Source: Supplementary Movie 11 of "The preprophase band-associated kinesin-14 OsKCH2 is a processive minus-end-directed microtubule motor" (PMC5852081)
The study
The authors purify fragments of OsKCH2, a plant kinesin with a motor domain flanked by two predicted coiled-coils (CC1 and CC2), from bacteria and use in vitro assays to test how each part affects its behaviour on microtubules. There are no cells in the movie.

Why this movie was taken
It tests a quadruple mutant of the GFP-tagged fragment 289-767, in which four positively charged residues in CC2 are replaced by alanine (K760A/R761A/R764A/R766A). Single-molecule TIRF microscopy with 1 mM ATP. Green: GFP-tagged motor molecules. Red: a HiLyte 647-labelled microtubule fixed to the coverslip, with its plus end made brighter; the white arrowhead marks the plus end. Top panel: red channel alone; bottom panel: red and green merged, same field. Recorded continuously with 200 ms exposure for 1 min; the printed clock (min:sec) runs from 00:00 to 01:00. Scale bar 5 µm.

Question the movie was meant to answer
How do individual mutant motor molecules behave on a single microtubule, including whether they bind, for how long, and whether and in which direction they move?

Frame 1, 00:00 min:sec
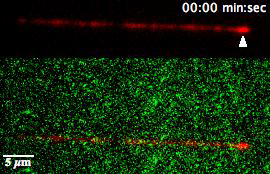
The system here is a single-motor test of how a rice kinesin-14 stays on its track. The motor domain of OsKCH2 hydrolyses ATP and binds tubulin, and the coiled-coils on either side probably pair two chains and may add contacts with the microtubule. Kinesin-14s generally move toward the minus end, and many detach after one or a few steps unless they work in teams or have a second tether. In this fragment, four lysines and arginines in CC2 have been changed to alanine. The likely idea is that those positive charges hold the motor near the acidic tubulin surface, so losing them should shorten binding or stop sustained movement, while the ATPase head remains in place. With 1 mM ATP, an active motor has fuel to step.

The fixed microtubule offers roughly 37 µm of track, with its plus end at the arrowhead, so minus-end-directed motors would travel away from it. At this moment no GFP-motor stands out as a distinct spot on the lattice. Weak GFP signal overlaps the microtubule in patches, but similar speckle fills the surroundings, so it could be brief binding, unbound motor or camera noise. One frame cannot show dwell time or direction; spots must persist or shift along the track.

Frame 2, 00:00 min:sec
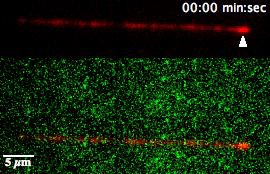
No mutant motor has visibly bound or started a run over this interval, which is under a second on the clock. The faint GFP patches that overlapped the middle of the microtubule have not stayed in place or shifted together toward the minus end. Weak signal now shows at other points along the lattice, but the speckle away from the track reshuffles just as much, so these changes cannot be counted as landings or detachments.

A motor held on the lattice should appear as a compact spot through successive 200 ms exposures, whereas one diffusing in solution, or touching tubulin for only tens of milliseconds, would blur into the background. The absence of spots therefore fits weak or very brief binding after loss of the CC2 charges. It could equally mean that few motors have met this microtubule so far, and such a short interval cannot separate the two.

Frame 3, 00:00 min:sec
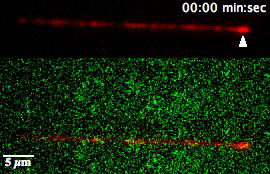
The mutant motors still show no resolvable landing or run, and the clock has not yet reached one second. GFP signal overlaps the lattice slightly more at a few places along its middle stretch, but none of it forms a compact spot that carries over from the previous frame, and patches just as strong come and go away from the track. These overlaps could be motors touching tubulin for about one exposure, or simply background falling on the microtubule.

The motors also show no build-up at the plus end or at the opposite, minus end, where processive minus-end-directed motors might collect if they paused before letting go. That is weak evidence this early: even a motor moving at a few hundred nanometres per second, typical of processive kinesins, would cover only a small part of this track in under a second.

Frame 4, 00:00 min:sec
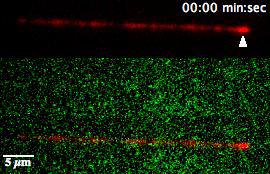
The mutant motors again show no resolvable binding or stepping, and the clock is still under one second. GFP signal overlapping the middle of the lattice has faded at one place and appeared a micrometre or two away, but no compact spot links the two positions. The change is no larger than the flicker away from the microtubule, so it should not be read as a motor moving.

The diffuse GFP signal on both sides of the track probably includes unbound motor passing through the thin illuminated layer, along with camera noise. If so, motors are available but are not being held on tubulin long enough to stand out. That would fit a head that releases during its ATP cycle with no charged CC2 contact to keep it nearby, but this mutant alone, over so short a time, cannot show that the lost charges are the cause.

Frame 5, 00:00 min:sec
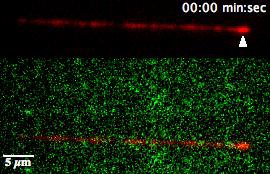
Mutant motors may be touching the lattice near its plus end, but this is only a candidate landing. GFP signal now overlaps the track about 3 µm behind the plus tip and in a second patch several micrometres toward the minus end, and both places had less overlap one frame earlier. A compact GFP spot well away from the microtubule, near the minus-end side of the field, is no new arrival: weak signal has been at the same place since the first frame. It is probably a motor or small cluster caught on the glass, so a spot of this strength does not by itself show binding to tubulin.

If the lattice patches are bound motors, their heads should hold them there through the next exposures, or carry them away from the plus end if they step as kinesin-14s usually do. Two patches appearing together do not show movement from one to the other. Loss of both by the next frame would fit contacts lasting about one exposure, or chance background.

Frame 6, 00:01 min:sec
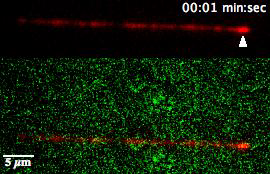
The mutant motors did not hold on at the candidate landing sites. The GFP overlap behind the plus tip and the patch several micrometres toward the minus end have both weakened, which fits contacts of about one exposure or chance background. Weak, diffuse overlap in the minus-end half lies over 15 µm from those sites, far too distant for a kinesin to have stepped there within one interval.

The strongest GFP cluster lies beside the lattice, almost 3 µm from its mid-stretch, and signal has been at that place in every frame so far. That steadiness fits motor stuck to the glass, perhaps a slow aggregate, and not motors stepping on tubulin. Motor held at the surface can therefore be seen in this assay, so a molecule held firmly on the lattice should be visible too.

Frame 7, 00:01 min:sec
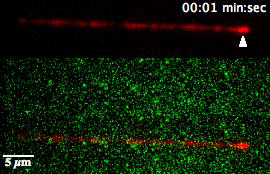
The mutant motors still show no hold on the track, while several GFP spots beside it stay put. The cluster almost 3 µm from the mid-stretch varies in sharpness but has not left, as expected for motor stuck to the glass and imaged with few photons. The nearer spot, just under 1 µm from the lattice and about 18 µm from the plus end, is compact now; weaker signal preceded it there, so it is not a step or run.

Faint GFP spots lie about 0.5 µm from the minus-end half, on the same side of the microtubule as the nearer spot. One of them, about 26 µm from the plus end, marks a place that has carried signal since the first frame. If the GFP and microtubule images are slightly misaligned, these could be motors on tubulin; otherwise they are on the glass. Spots of similar strength occur far from the track, where tubulin cannot be holding them, so glass-held motor is the likelier reading. Movement away from the plus end along a line parallel to the track would favour stepping, and none is seen.

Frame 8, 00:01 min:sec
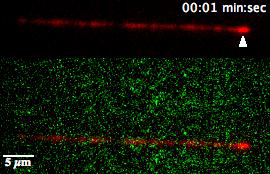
The mutant motors still make no hold or run on the lattice itself that can be told from background. GFP signal about 26 µm from the plus end, about 0.6 µm beside the minus-end half, remains at its place through successive exposures, although it is hard to see in any single noisy one. A motor lingering without travel on the glass explains this better than stepping.

The spot just under 1 µm from the mid-stretch looks ragged but is in nearly the same place, so it too is lingering without clear travel. It could be on tubulin only if the two channels are misaligned.

A compact GFP spot has appeared about 1.5 µm from the lattice on the opposite side, and the cluster almost 3 µm away on the same side as the lingering spot is still there. One misalignment could not put both on the track, so at least one, and probably both, is motor near the glass. Signal this strong off the track means similar flashes on it cannot be counted as landings unless they stand out in brightness or persist.

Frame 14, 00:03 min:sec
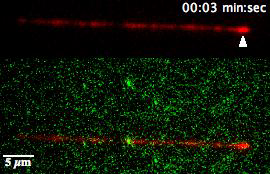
A mutant motor has probably landed on the microtubule, the first convincing binding candidate so far. A compact GFP spot, brighter than the surrounding speckle, now sits on the lattice near its midpoint, roughly 19 µm from the plus end. The matching spot above is its copy in the GFP-only view, not a second motor. Overlap there was only faint one exposure earlier and inconsistent before that, so the motor either bound within the last few hundred milliseconds or was only briefly in contact before. The spot could be one molecule or a small cluster.

If it is a landing, losing the four CC2 charges does not abolish binding, and the motor head may provide the contact. Dwell time and direction are still unknown, as no travel has been seen.

The close overlap makes gross channel misalignment less likely, so earlier off-track spots were probably not on tubulin. One off-track cluster, 2–3 µm from the mid-stretch, recurs in place, suggesting uneven background or motor near the glass.

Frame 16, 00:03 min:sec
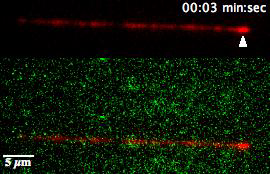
The mutant motor did not stay on its track: its compact GFP spot near the middle of the lattice fell to less than half its strength within one exposure and is gone now. Weak signal one exposure before and after the bright one puts the contact at about half a second, with no travel beyond its blur. This fits a head that lets go during its ATP cycle when mutated CC2 cannot keep it near tubulin. GFP bleaching could also end one such signal, but GFP spots beside the track have stayed visible for the whole three seconds so far, so detachment is likelier.

The broad patch within about half a micrometre of the site is not good evidence for the same motor held loosely. A longer-lasting GFP spot lies about 0.8 µm off the lattice there and probably contributes most of it.

A compact GFP spot has also appeared about 3.5 µm from the minus-end half of the microtubule, at the edge of the image. It is too far away to be bound there, so sharp flashes can arise without this track, and one landing needs others like it before it can stand for the motor's behaviour.

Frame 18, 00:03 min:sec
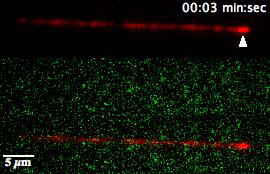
The mutant motors have left no lasting contact on this microtubule. The broad GFP patch near mid-lattice has weakened over a few hundred milliseconds; signal remains nearby, just over 1 µm to one side, too far off the lattice to be the same motor still bound. This gives no support to a motor held loosely after the landing. The sharp off-track spot beside the minus-end half has also vanished, so brief flashes occur off the track as well as on it.

A small GFP spot sits just under 1 µm from the lattice, about 13 µm from the plus end. Signal has been at that place since the first second, so it is probably motor caught on the glass and not one passing through. The off-track cluster almost 3 µm from mid-stretch also stays, strengthening the case for surface-held motor.

With no spot tracked along the lattice, directionality remains untested. Weak holding without the CC2 charges fits, but rare encounters would look the same.

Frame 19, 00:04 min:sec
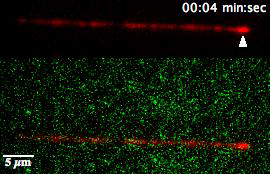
The mutant motors still show no lasting hold on the track. GFP signal near the middle of the lattice, about 18 µm from the plus end, is broad and partly spills off the microtubule. A spot held about 0.8 µm to one side of the lattice has been there for most of the recording, so this is probably that glass-held motor brightening and fading in noise, not a new contact. It does not continue the earlier landing, which lay on the lattice itself and ended within about half a second.

The GFP spot just under 1 µm from the lattice, about 13 µm from the plus end, has persisted in nearly the same place, as motor caught on the glass would. It shows no travel along the track. A compact spot about 5 µm from the lattice near its minus end is also too far away to be bound. Direction therefore remains untested.

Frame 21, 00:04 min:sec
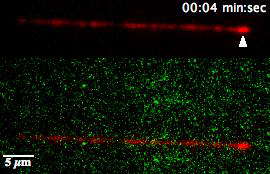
The mutant motors still make no sustained contact or run on the lattice. The broad GFP signal near mid-lattice has weakened again; it belongs to a spot held beside the track and does not mark a lasting binding site on tubulin.

A compact GFP spot stands out beside the minus-end half, about 26 µm from the plus end, through the last two exposures. Signal has been at that place since the start, so this is a steady emitter seen more clearly, not a fresh landing. It is centred about 0.6 µm to one side of the lattice and is not stepping, so motor caught on the glass is the likelier reading.

The spot about 5 µm off the track near its minus end also keeps returning in place, which shows again that persistence does not require tubulin. The signal about 13 µm from the plus end has stayed within its blur, about 0.9 µm off the lattice, with no plus-end or minus-end movement. The only contact clearly on the lattice so far is the brief one at 3 s.

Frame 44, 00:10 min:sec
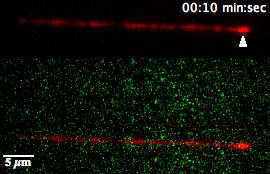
The mutant motors still make no sustained run, now over about five seconds, in which the unmutated fragment, moving at about 0.1 µm/s in its own recording, would shift about half a micrometre. No GFP spot shifts progressively along the lattice, and none collects at the minus end.

A small bright GFP overlap appeared around 6 s on the lattice about 19 µm from the plus end, and again about a second later, each for an exposure or two. These fit repeated brief contacts by the motor head, at the stretch where the 3 s landing occurred, though a faint glass-held spot beside it may add signal.

A different kind of signal began at about 8 s, about 11.6 µm from the plus end: a GFP spot on the lattice, bright at first and then dimmer, that has held its place for two seconds. It could be a motor bound without stepping, or motor stuck to the glass under the track.

Spots beside the lattice, about 13 and 26 µm from the plus end, remain in place. Their steadiness over ten seconds makes glass-held motor much likelier than binding.

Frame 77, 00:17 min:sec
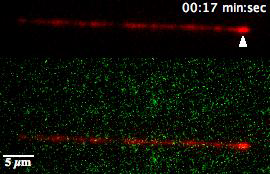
A mutant motor briefly touched the lattice at about 12 s, about 7.6 µm from the plus end: a sharp GFP spot centred on the track for two exposures, about half a second, and then lost without travel. This is the clearest contact since 3 s and again ends too soon for stepping to be resolved. Weaker overlaps at about 14 s near 19 µm and 16 s near 24 µm cannot be told from faint glass-held signal at those places.

The on-lattice spot 11.6 µm from the plus end has now stayed within about 0.15 µm for nine seconds, where a motor walking at about 0.1 µm/s would have covered close to 1 µm. If a motor is bound there, it is held and not walking; it may equally be stuck to the glass.

The other persistent GFP signals are off the track. One about 2.2 µm away lasted from about 9 to 14 s before vanishing, and the cluster almost 3 µm from mid-stretch has stayed throughout. Motor at a surface is thus visible for seconds, so contacts of half a second on tubulin are not simply cut short by bleaching.

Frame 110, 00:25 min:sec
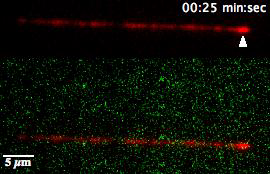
A mutant motor made another brief contact at about 23 s, about 23 µm from the plus end: a GFP spot centred on the lattice for two exposures, then gone without travel. A single-exposure flash also touched the plus-end tip about two seconds earlier. No GFP spot advances along the lattice over these eight seconds and none gathers at the minus end.

The GFP spot 11.6 µm from the plus end still sits on the lattice. It has held within its blur for about 17 s, long enough for a motor at 0.1 µm/s to cover well over 1 µm, so whatever holds it, it is not walking.

The spots about 26 µm and 13 µm from the plus end, 0.6 and 0.9 µm off opposite sides of the track, have been present throughout and show no travel, so both are probably motor on the glass. The cluster almost 3 µm from mid-stretch was lost at about 19 s after holding since the start, as a bleaching or detaching surface-held cluster would be.

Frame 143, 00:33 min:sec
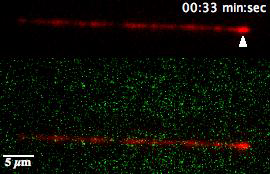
The mutant motors again make no directed run. The GFP spot held on the lattice 11.6 µm from the plus end vanished in a single step at about 26 s, after some 18 s in one place. A motor that let go or bleached would look like this; either way it took no resolvable run.

The bright spot about 13 µm from the plus end stays lit throughout these seconds, varying in sharpness, just under 1 µm off the lattice. It is more likely motor caught on the glass, perhaps a small cluster, than a molecule on tubulin. It also shows that held GFP-motor can be seen for many seconds, so dim signal is less likely to hide long binding.

Overlaps about 18 µm from the plus end at about 28 and 30 s each lasted one exposure and could be brief contacts or flicker from the glass-held spots flanking that stretch.

Signal near 26 µm is steady, about 0.6 µm off the other side from the 13 µm spot. Because the spots flank the track, one channel shift cannot put them all on it.

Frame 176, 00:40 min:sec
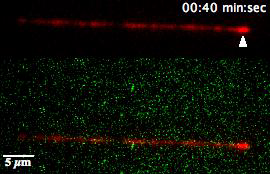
A mutant motor, or a small cluster, is now held in place without stepping, beside the track. GFP signal about 18 µm from the plus end jumps to two or three times its earlier strength at about 34 s and stays there to 40 s. It shifts no more than about 0.2 µm along the track, whereas a motor walking at about 0.1 µm/s would have covered 0.6 µm. This argues against directed movement by this molecule.

It is centred 0.7 µm to one side of the lattice, at a place that already carried weaker steady signal, so a second motor caught on a sticky patch of glass is the likeliest reading. The brief contacts at 3, 12 and 23 s were centred within about 0.2 µm of the lattice, so the two channels are well aligned and a shift cannot bring this spot, or the steady one near 26 µm, onto tubulin. It therefore says little about how the motor behaves on its track.

On the lattice itself only weak, single-exposure overlaps occur in these seconds. The glass-held spot about 13 µm from the plus end dims near the end.

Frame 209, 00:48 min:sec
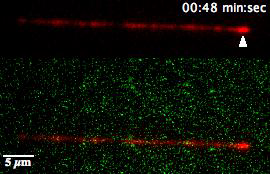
A mutant motor or small cluster struck the lattice at about 41 s, about 9 µm from the plus end, giving the brightest GFP flash on the track so far. It was centred on the microtubule and lasted a single exposure, about 0.2 s, so this encounter ended almost at once.

A longer contact began at about 48 s, about 18 µm from the plus end. This GFP spot lies on the lattice, not at the glass-held site 0.7 µm beside it, and has persisted for five exposures without travel beyond its blur. A motor held by its head between releases would do this. A broader patch is now also on the lattice about 9.6 µm from the plus end, probably another contact.

The bright spot beside the track at 18 µm fell back to its earlier weak level at about 42–43 s, after roughly eight seconds in place, as a glass-held motor that bleached or let go would. The steady signal near 26 µm continues, and a spot 5 µm from the plus end lies almost 1 µm off the track, so neither counts as binding.

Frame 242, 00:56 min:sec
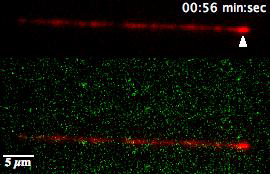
The mutant motors make a burst of brief contacts with the microtubule at the start of this interval. Around 49 s GFP spots sit on the lattice at several places: one about 2.4 µm from the plus end for a single exposure, one about 9.6 µm away for about one to two seconds, one about 25.5 µm away for a single exposure, and the contact at 18 µm, which lasts close to two seconds in all. None moves beyond its blur of about 0.2–0.3 µm. At about 0.1 µm/s a walking motor would barely exceed that before release, so the contacts are too short to reveal a step or direction, but they rule out a long run.

After about 51 s the track is quiet, and the sharpest GFP spots lie off it: one about 2.4 µm away near the minus end at 51 s, one almost 3 µm away on the other side at 53 s, and one about 1.3 µm from the track near its plus end from about 54 s. The first two pass quickly. The third stays in place, probably caught on the glass, as the steady spot near 26 µm is.

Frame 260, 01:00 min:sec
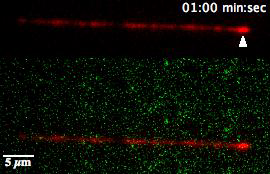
The mutant motors end the minute without a resolvable run. One more GFP spot sits on the lattice at 57 s, about 3 µm from the plus end, for two or three exposures and then is lost, as in a brief contact by the motor head. Overlap about 19 µm from the plus end at 58 s is weaker and may be glass-held signal. The steady spots near 26 µm and near the plus end remain in place, off the track, to the last frame.

Over the whole minute, about ten brief GFP spots appeared centred on the lattice, far more than on equally wide strips beside it, so the mutant does bind tubulin. Most lasted one or two exposures and the longest about two seconds; none travelled and none collected at the minus end. Surface-held spots stayed lit for many seconds, so bleaching did not set these dwell times.

In their own recording, single unmutated motors walk toward the minus end at about 0.06–0.19 µm/s, some for more than 10 µm. Losing four CC2 charges therefore probably removes the hold that keeps the motor on its track while the head releases.

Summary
Kinesin-14 motors bind tubulin through ATPase heads and generally step toward the minus end, but most let go after a brief contact unless something else holds them; a fungal relative loses processive movement, though not its power to glide microtubules, when its microtubule-binding tail is removed (PMC5216134). This OsKCH2 fragment lacks four positive charges in CC2. With 1 mM ATP, the mutant made no sustained run along the roughly 37 µm microtubule in 60 s. It did bind: about ten GFP spots appeared centred on the lattice, clearly at about 3, 12, 23, 41, 48–49 and 57 s. Most lasted one or two exposures (0.2–0.5 s), the longest about 2 s, and none travelled or collected at an end. Other GFP spots stayed fixed for many seconds, mostly 0.6–3 µm off the track, and are probably motors stuck to the glass. The likeliest mechanism is that the CC2 charges keep the motor near tubulin while the head releases.

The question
Largely. Individual mutant motors bind the microtubule: among the brightest transient GFP spots, about a third lie within 0.25 µm of the lattice, several times more than an even scatter would give. They stay for one or two exposures as a rule, up to about 2 s, and do not walk detectably. Direction cannot be assigned, because at the unmutated motor's speed such dwells would give only 0.02–0.4 µm of travel, about the blur of a spot. In its own recording (Supplementary Movie 3) the unmutated fragment walks toward the minus end at about 0.06–0.19 µm/s, in one case for about 18 µm in under 3 min, so the mutant has lost long runs. Its heads still work: in Supplementary Movie 10, surface-bound mutant motors glide a microtubule at about 0.09 µm/s with its plus end leading, as minus-end-directed motors do. One microtubule for one minute remains a small sample.

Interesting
1. GFP spots about 13, 18 and 26 µm from the plus end stay in place beside the lattice, the one at 26 µm for the whole minute. Similar fixed spots occur well away from the track, and the brief contacts centre on the lattice, so I favour glass-held motor over misaligned channels, with good confidence. Imaging the field without microtubules would test it.

2. One spot sat on the lattice itself, 11.6 µm from the plus end, from about 8 to 26 s, then vanished in one step without moving. It may be a motor, perhaps damaged, locked on tubulin, or motor stuck to glass under the track; with fixed spots scattered across the field, chance overlap is quite possible. Repeats on many microtubules would show whether such long holds are enriched on tubulin.

3. The truncated fragment ending at residue 720, which lacks the end of CC2, also shows brief, immobile spots on its lattice (Supplementary Movie 9). That similarity fits the idea that the lost charges matter for the hold, though folding or pairing of CC2 could be changed too. Counting bleaching steps would show whether the mutant is still a dimer, and lowering salt could test whether remaining charges restore binding.

4. Diffuse GFP signal drops to about a third of its starting level within the first 8 s and then stays nearly level. Bleaching of motor near the surface is probable, loss of motor to the chamber walls possible. Opening the shutter intermittently would test this.

